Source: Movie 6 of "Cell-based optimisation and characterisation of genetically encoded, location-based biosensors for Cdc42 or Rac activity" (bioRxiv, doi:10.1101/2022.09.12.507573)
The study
The authors build and test fluorescent sensors meant to report where the endogenous Rho GTPases Cdc42 or Rac are active in living mammalian cells. Such a sensor is a binding domain for the active GTPase fused to a fluorescent protein; by design it is cytosolic when unbound and moves to wherever the active GTPase is.

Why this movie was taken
It is a test of the Cdc42 sensor dimericTomato-WASp(CRIB) in SUM159 human breast cancer cells treated with the phorbol ester PDBu (1 µM), used to induce invadopodia (F-actin-rich protrusions; actin is not labelled here). Two separate TIRF time-lapses are placed side by side, both of sensor-expressing cells; TIRF shows mainly fluorescence near the coverslip. The single channel is inverted grey: darker means more sensor signal. The clock is min:s, from 00:00 to 30:00 (181 frames, so about 10 s apart if evenly spaced); "+PDBu" is printed when the drug is present. No scale bar is visible in the frames supplied.

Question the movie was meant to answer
Does the distribution of the Cdc42 sensor in these cells change after PDBu, and if so, when and where?

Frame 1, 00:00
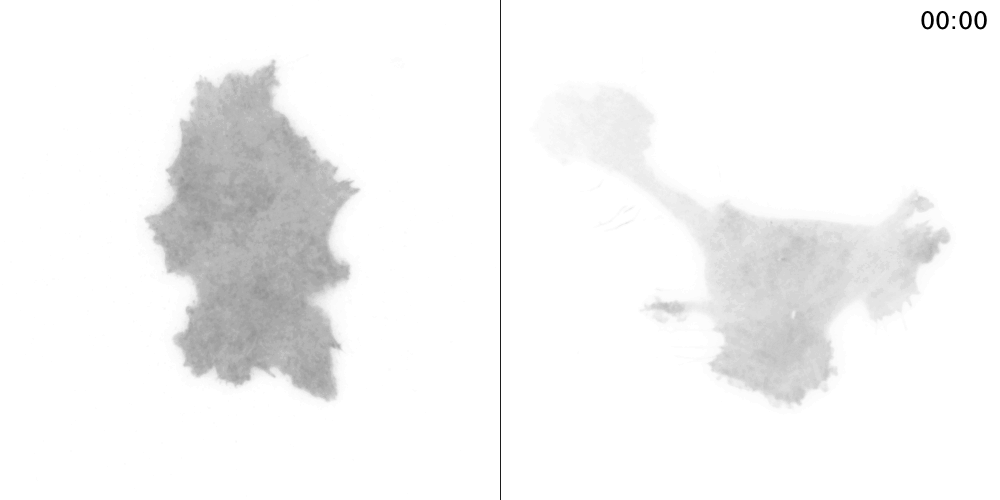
Cdc42 is a membrane-anchored Rho GTPase that cycles between an inactive GDP-bound state and an active GTP-bound state. Active Cdc42 binds the CRIB domain of WASp-family proteins, which helps free them to drive Arp2/3-dependent actin branching. The sensor borrows only that CRIB domain, fused to dimericTomato, so it should idle in the cytosol and gather wherever endogenous Cdc42-GTP is concentrated. PDBu mimics diacylglycerol and activates protein kinase C, which in many cells, from other work, remodels adhesions and actin into invadopodia. The experiment asks whether Cdc42 activity becomes localised as that happens.

No drug is marked yet, so this is the baseline. The SUM159 cells are well spread and adherent: one is broad with a spiky margin and concave edges between its attachment points, the other extends long arms, one of them ending in a faint, flat lobe. The sensor lies diffusely over the ventral face with soft mottling and no discrete puncta, as expected if most of it is unbound. It is denser at some protrusion tips of the branched cell, which could be local Cdc42 activity, but cell thickness or closeness to the coverslip would look the same in TIRF without a volume marker.

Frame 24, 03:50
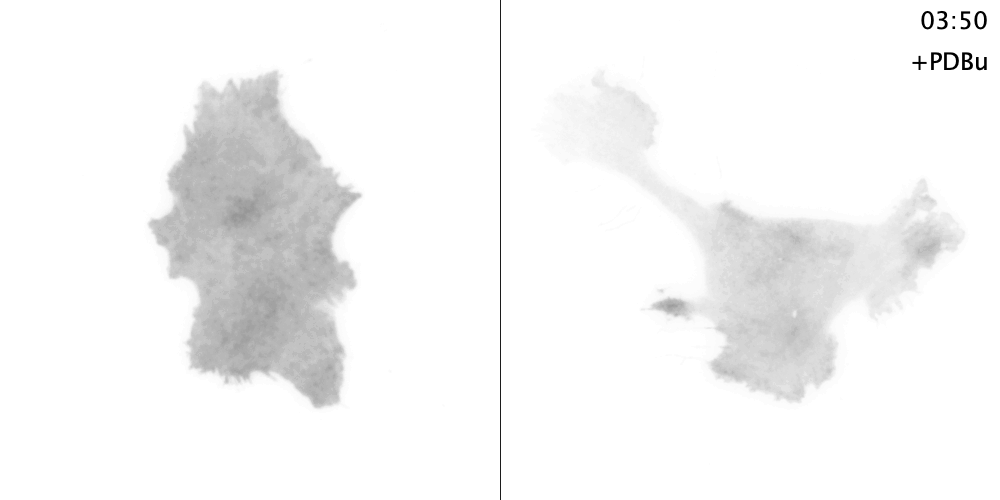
Within two and a half minutes of PDBu (marked from 01:30), the branched cell's edges are beginning to respond, but Cdc42 sensor has not gathered into puncta. The margin of its faint flat lobe pushes out a small irregular protrusion by 02:50, and the rim is slightly denser by 03:50. The short side process, joined to the body by a pale neck, also gains density and area, most clearly at 03:50. PKC activation probably stimulates actin-driven ruffling here, and Cdc42-GTP could be recruiting sensor to these tips, though a thickening or more closely apposed tip would look the same. Thin ruffles already flanked the side process before the drug, and the opposite arm made most of its advance before the drug and then stalls, so neither is evidence of a PDBu response.

The broad cell's central dense patch is not a PDBu response: it emerges by 00:40 to 01:20, without drug, and afterwards only becomes somewhat more compact. It probably reflects the ventral membrane settling closer to the coverslip or more cytoplasm there. Invadopodia-like sensor clusters are not yet visible in either cell.

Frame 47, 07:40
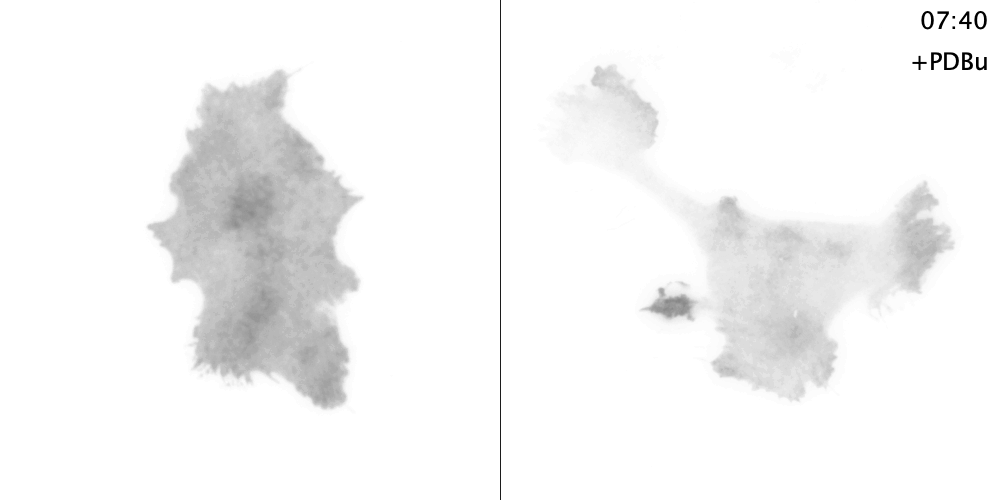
The branched cell is now concentrating Cdc42 sensor at its extremities while its body pales. The rim of the faint flat lobe darkens strongly from 04:30 and stays dense. The short side process has darkened and widened, throwing out transient ruffles to one side at 05:40 and the other by 07:40. The far arm has stopped advancing and drawn back slightly, yet its terminal fan has become more uniformly dense. Accumulation without general advance suggests Cdc42-GTP is recruiting sensor there, possibly downstream of PKC, but contracting or thickening tips would also look denser. Body paling fits depletion of free sensor, but also bleaching or lifting from the coverslip.

The broad cell barely changes outline. Its central patch fades by about 05:10, then returns denser and grainier at 07:00 to 07:40, with a streak strengthening toward the lower end. This fluctuation weakens my earlier idea of simple settling; early ventral Cdc42 activation is possible, but no discrete, lasting invadopodia-like puncta are resolved yet.

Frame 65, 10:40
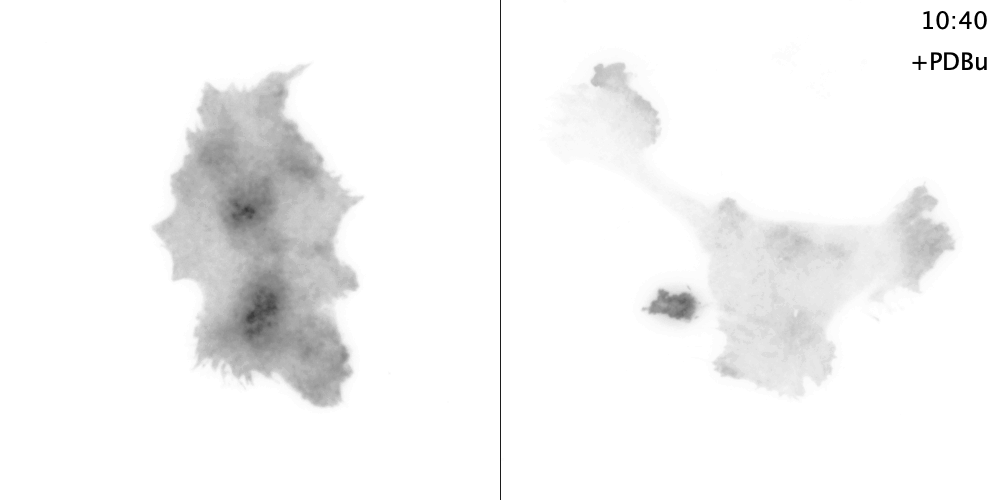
The broad cell now gathers Cdc42 sensor into small clusters on its ventral face, the first invadopodia-like pattern in this movie. The central patch darkens from about 08:00 and the lower streak follows, steeply from about 08:50. Distinct grains appear within them by 09:40, look smoother at 10:10 and are sharp again at 10:40, so individual clusters may be unstable or focus may vary. Two diffuse patches also appear on either shoulder of the upper cell from about 08:30, without grains. The outline hardly moves, so this is internal reorganisation rather than spreading. Cdc42-GTP, downstream of PKC, is probably recruiting sensor to sites where WASp-family proteins could nucleate branched actin. A closer ventral membrane could explain the diffuse halo and shoulders, but less easily the grains, unless tiny protrusions push cytoplasm toward the coverslip. The central patch existed before drug, so PDBu seems to build on a predisposed region.

The branched cell's body forms no such clusters and pales slightly further, while its side process keeps enlarging and darkening and now looks mottled. Sensor therefore gathers in different places in the two cells.

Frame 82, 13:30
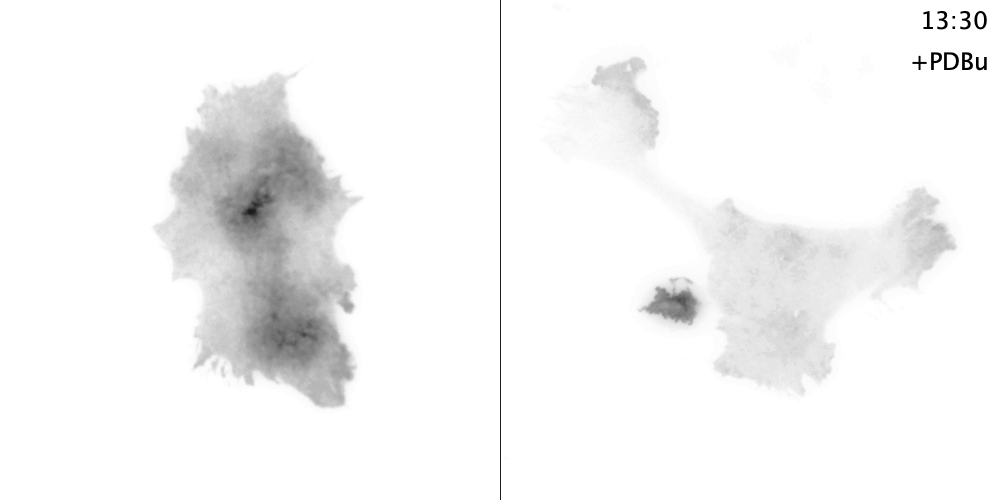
The broad cell keeps and sharpens one site of Cdc42 sensor clustering while remodelling the other. Its central grains soften around 11:40, then darken and align into a short, branching row from 12:00 to 13:30. The row lengthens toward one upper shoulder, whose diffuse sensor darkens and joins the central halo as the opposite shoulder fades. The lower cluster loses contrast by 11:40 to 12:00; by 12:30 finer, partly linked grains lie closer to the adjacent cell corner, and its halo shifts with them. Turnover plus new recruitment seems likelier than rigid sliding. Cdc42-GTP, with its activating GEFs and actin feedback, may be spreading to new ventral membrane, but a moving zone of close contact or cytoplasm could carry the halo. The persistent, sharpening centre strengthens the case for local Cdc42 activation at forming invadopodia, though without actin or matrix degradation their identity is unproven.

The branched cell's dense side process throws out thin, curved ruffles and keeps growing; by 13:20 it holds about 15% of that cell's signal near the coverslip, against 1% at the start. A thin, faint bridge still joins it to the paling body, so it could be drawing free sensor from there, although bleaching may also pale the body.

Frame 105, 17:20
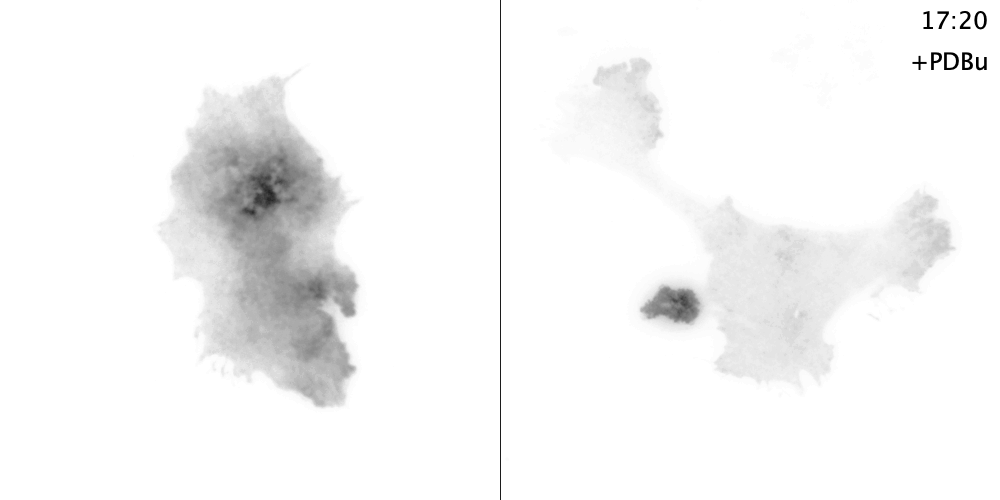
The broad cell is now consolidating Cdc42 sensor at its central ventral site while losing the lower one. The lower grains are sharpest at 14:10, shrink toward the cell edge by 14:50, and are largely gone by 15:20 to 16:00. Meanwhile the central row breaks into discrete dark grains by 15:20, which merge into a dense core by 16:40 and then spread into a wider, looser rosette-like group at 17:20. Because the two sites change in opposite directions within one cell, bleaching or uniform focus drift cannot explain it. Local Cdc42-GTP is probably sustained by feedback at the centre and switched off below; competition for shared GEFs or actin regulators is a guess.

Near the lost cluster, the cell edge indents into a cleft beside a growing side lobe, and a diffuse patch appears at its base, so local detachment may also have contributed.

The branched cell's body still forms no clusters. Its side process throws out a curved ruffle at 14:30, then widens further, and darker grains emerge in the half nearer the body by 16:00 to 17:20. That could be a second kind of Cdc42-rich site, but a thickening process could also look denser and mottled.

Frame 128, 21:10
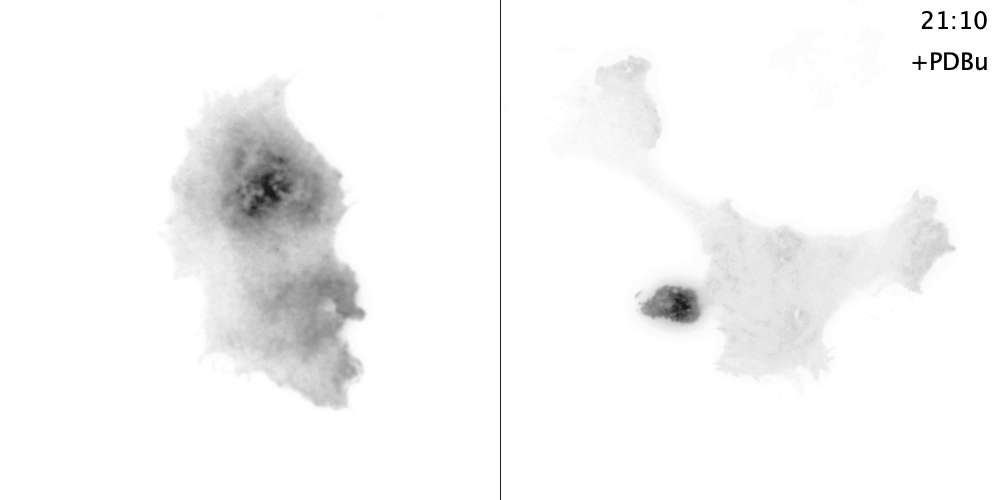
The broad cell now maintains a single dominant Cdc42-sensor cluster group whose internal pattern keeps turning over. The loose rosette at 17:20 condenses into a dense, branching core by 19:00 to 19:50, then opens by 21:10 into separate grains reaching further from it, while the surrounding halo tightens and the flank pales. A site that persists while its grains rearrange suggests continuing cycles of Cdc42 activation and inactivation, probably coupled to actin assembly, rather than a static deposit of sensor.

Lower down, the side lobe and neighbouring margin meet across the cleft by about 19:20, leaving a small gap. Sensor there spreads as a diffuse patch, but the lost grains do not return, so dense ventral signal alone does not produce clusters.

The branched cell's side process intensifies too: its grains are already dark by 18:10, before a brief curved ruffle at 18:40, and form a dark zone in the half nearer the body by 21:10. The process is now over four times denser than that body, from equal density at the start. Cdc42-rich clusters are a plausible reading, though its thickness keeps this uncertain. The main body still shows no comparable clusters.

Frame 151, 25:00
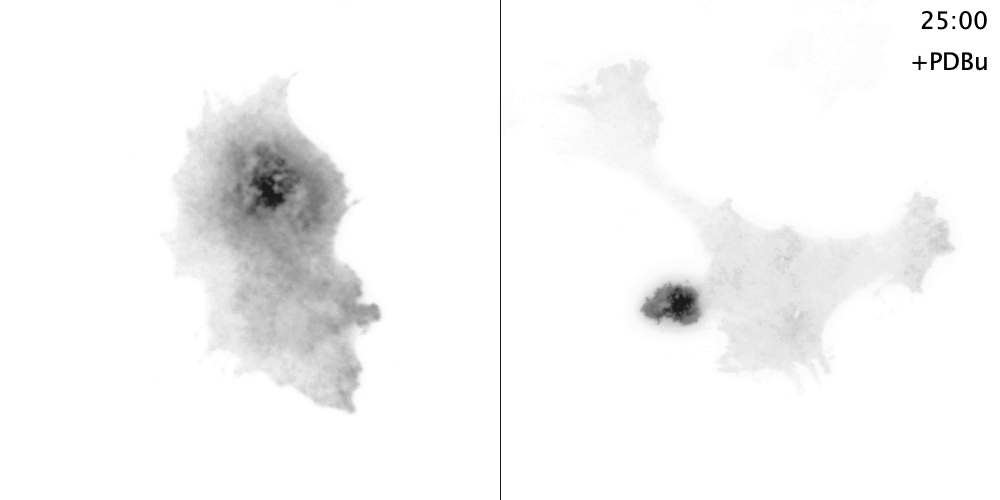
The broad cell holds Cdc42 activity at its one surviving ventral site while the cluster pattern there goes through another round of remodelling. The grains spread widest at about 22:10; those on the side facing the cell's lower half then thin out as the core fuses into a nearly solid mass by 23:00 to 23:40, although the darkest signal is at the display limit, which could hide gaps. By 24:20 new grains extend from the opposite side, and at 25:00 they form a broken arc around paler membrane. Loss on one flank with gain on the other points to local Cdc42 inactivation and renewed recruitment, probably tied to actin turnover at invadopodia, more than to simple drift.

The diffuse patch near the old lower site fades from about 22:30 without regaining grains, and the small gap there disappears as the margin closes. A dense knob extends from the side lobe, either a local protrusion or a thick, bleb-like bulge.

The branched cell's side process keeps its dark zone, enlarges slowly and throws out brief curved ruffles at 24:20, so it remains active. The rim of the faint lobe is paler than before, so early enrichment there is not sustained. The main body shows only faint speckling, too weak to call clusters.

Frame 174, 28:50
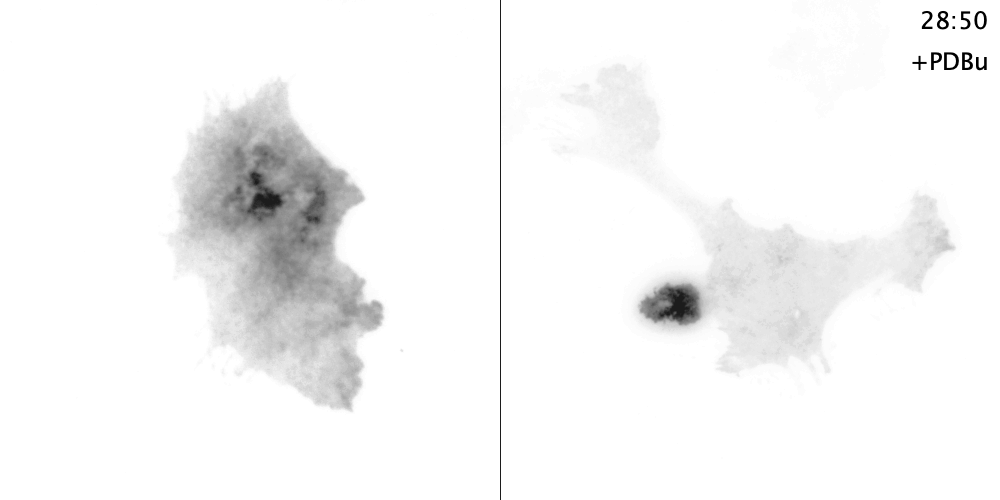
The broad cell is now opening a second site of Cdc42-sensor clustering as its central one shrinks, so PDBu-treated ventral membrane can still switch on new sites late in the movie. The central grains merge into a branching core by 27:00, then the core contracts and breaks up, leaving one compact remnant and a few smaller grains by 28:50. Faint speckling on the flank toward the concave edge at 26:20 becomes distinct grains by 28:10 and an elongated group by 28:50. Paler membrane separates the two sites, so local recruitment by newly active Cdc42 fits better than the core sliding sideways. Outward spread of activity with disassembly behind it would resemble the expanding ventral actin rosettes of another breast cancer line, but those were tied to Rac1 and WAVE [PMC4370635], so the parallel is a guess. The nearby margin had already broadened into a blunt point by 26:20, so a change in contact may contribute.

The branched cell's main body still forms no clear clusters, although its side process stays dense, briefly ruffles at 27:20 and holds about a third of that cell's signal near the coverslip.

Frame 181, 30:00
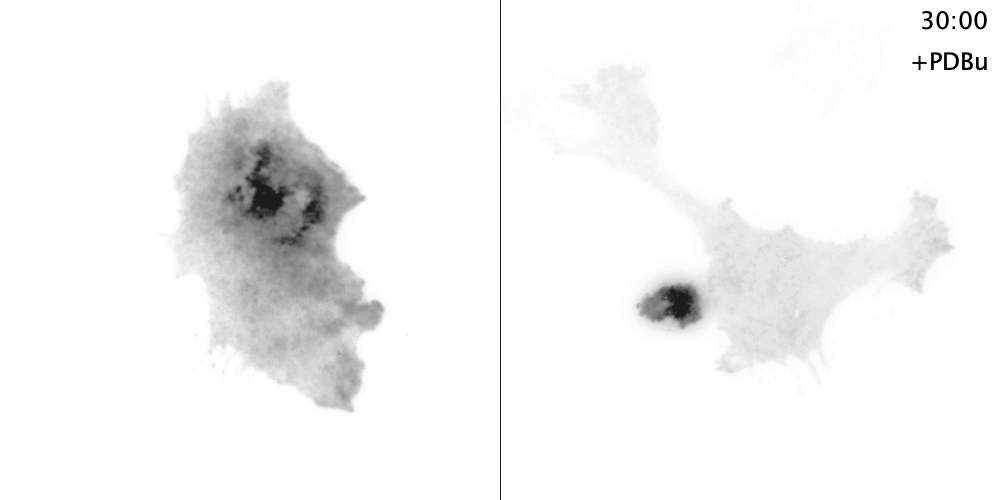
The broad cell ends the movie concentrating Cdc42 sensor at two ventral sites together. The shrunken central remnant regrows, thickening by 29:20 and re-forming a branch of grains toward the upper margin by 30:00. Meanwhile the newer group lengthens along its lower end into a beaded arc partly encircling the core, with paler membrane still between them. Simultaneous growth weakens both competition and a simple outward wave. More likely, each site renews Cdc42-GTP through its own GEF and actin feedback, although the whole cell also darkens by about a tenth in the last minute, so a shared rise in PKC input, membrane contact or focus could add to both.

The branched cell's body still lacks clear clusters. Its side process stays dense, having grown about tenfold in dense area since the start, while the faint lobe's rim is back near its starting density.

So the sensor redistributes after PDBu in both cells: into turning-over ventral clusters in the broad one from about 09:40, and into one grainy side process in the other. In the companion control (Movie 7), dimericTomato without the CRIB domain forms no such clusters after PDBu, although dense knobs grow along that cell's edge. Active Cdc42 at invadopodia is therefore the likely reading for the ventral clusters; actin and a volume marker in the same cell would be needed to confirm it.

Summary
Cdc42 switches between inactive GDP-bound and active GTP-bound forms. The sensor carries the WASp CRIB domain, so it should leave the cytosol where Cdc42-GTP accumulates. PDBu activates protein kinase C, which can promote Cdc42-linked actin remodelling.

At 00:00 both cells hold the sensor diffusely. In the broad cell, a soft central patch emerges at 00:40 to 01:20, before PDBu is marked (from 01:30). Sensor grains appear there and at a lower site by 09:40. The lower site is lost by about 16:00, while the central one persists, repeatedly fusing and dispersing. A second group forms beside it by 28:10 to 28:50, and both strengthen by 30:00. Renewed Cdc42 activation and inactivation probably underlies this turnover.

The branched cell's lobe margin protrudes by 02:50 and its tips gain sensor by 07:40; the lobe rim later fades back to about its starting density. Its main body pales and shows only faint speckling. Its short side process instead ruffles, darkens and enlarges throughout, about tenfold in dense area, with dark grains by 18:10. Its share of that cell's signal near the coverslip rises from about 1% to a third.

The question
The movie answers largely yes: sensor distribution changes after PDBu in both cells, but in different places. The broad cell shows it best: diffuse at 00:00, a soft patch at 07:40, grains from 09:40, a loose cluster group at 17:20, a dense core at 25:00, and a core partly encircled by an arc at 30:00. The branched cell shows early tip enrichment (07:40), then lasting accumulation in one side process, with no clusters in its body.

Companion recordings help. The same sensor gathers into a dense, grainy site in another SUM159 cell after PDBu (Movie 5), whereas dimericTomato alone keeps a nearly unchanged ventral texture (Movie 7). That argues against bleaching, focus or the fluorophore as the cause of the clusters. However, the control cell also grows dense knobs at its edge, so marginal density alone is weak evidence for active Cdc42.

Local Cdc42 activation at invadopodia is likely, and a different Cdc42 biosensor detects activity at invadopodia in ovarian cancer cells [PMC8756770]. Here it remains unproven without actin, or a volume or membrane marker in the same cell. With few cells, no vehicle control and a patch predating the drug, PDBu's causal role is supported by timing only.

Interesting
1. The broad cell's clusters rearrange within a lasting site, then gain an arc around the core (25:00, 30:00). This could be self-renewing Cdc42-actin feedback building a rosette. Turnover is fairly certain, the mechanism a guess. Image F-actin and cortactin alongside the sensor, then inhibit Arp2/3 or deplete candidate GEFs such as FGD1, which links to invadopodia through TKS5 in other tumour cells [PMC7480108].

2. The broad cell's clusters sit in a diffuse halo as its flanks pale (17:20 to 25:00). The halo could be weaker Cdc42 activity, or membrane and cytoplasm drawn closer to the coverslip. I cannot separate these. Compare the sensor with a non-binding CRIB mutant and a membrane marker in the same cell.

3. The branched cell's side process fills with sensor while the body pales. A faint bridge joins the two until at least 13:20, after which glow from the process hides it. It ends more than four times denser than the body, whereas the control cell's edge knobs reach only about 1.2 times their cell's density. That favours sensor binding over thickening alone, but confidence is moderate because cell shapes and display settings differ. Volumetric imaging with a membrane marker would test thickness; photobleaching the body would test whether it feeds the process.

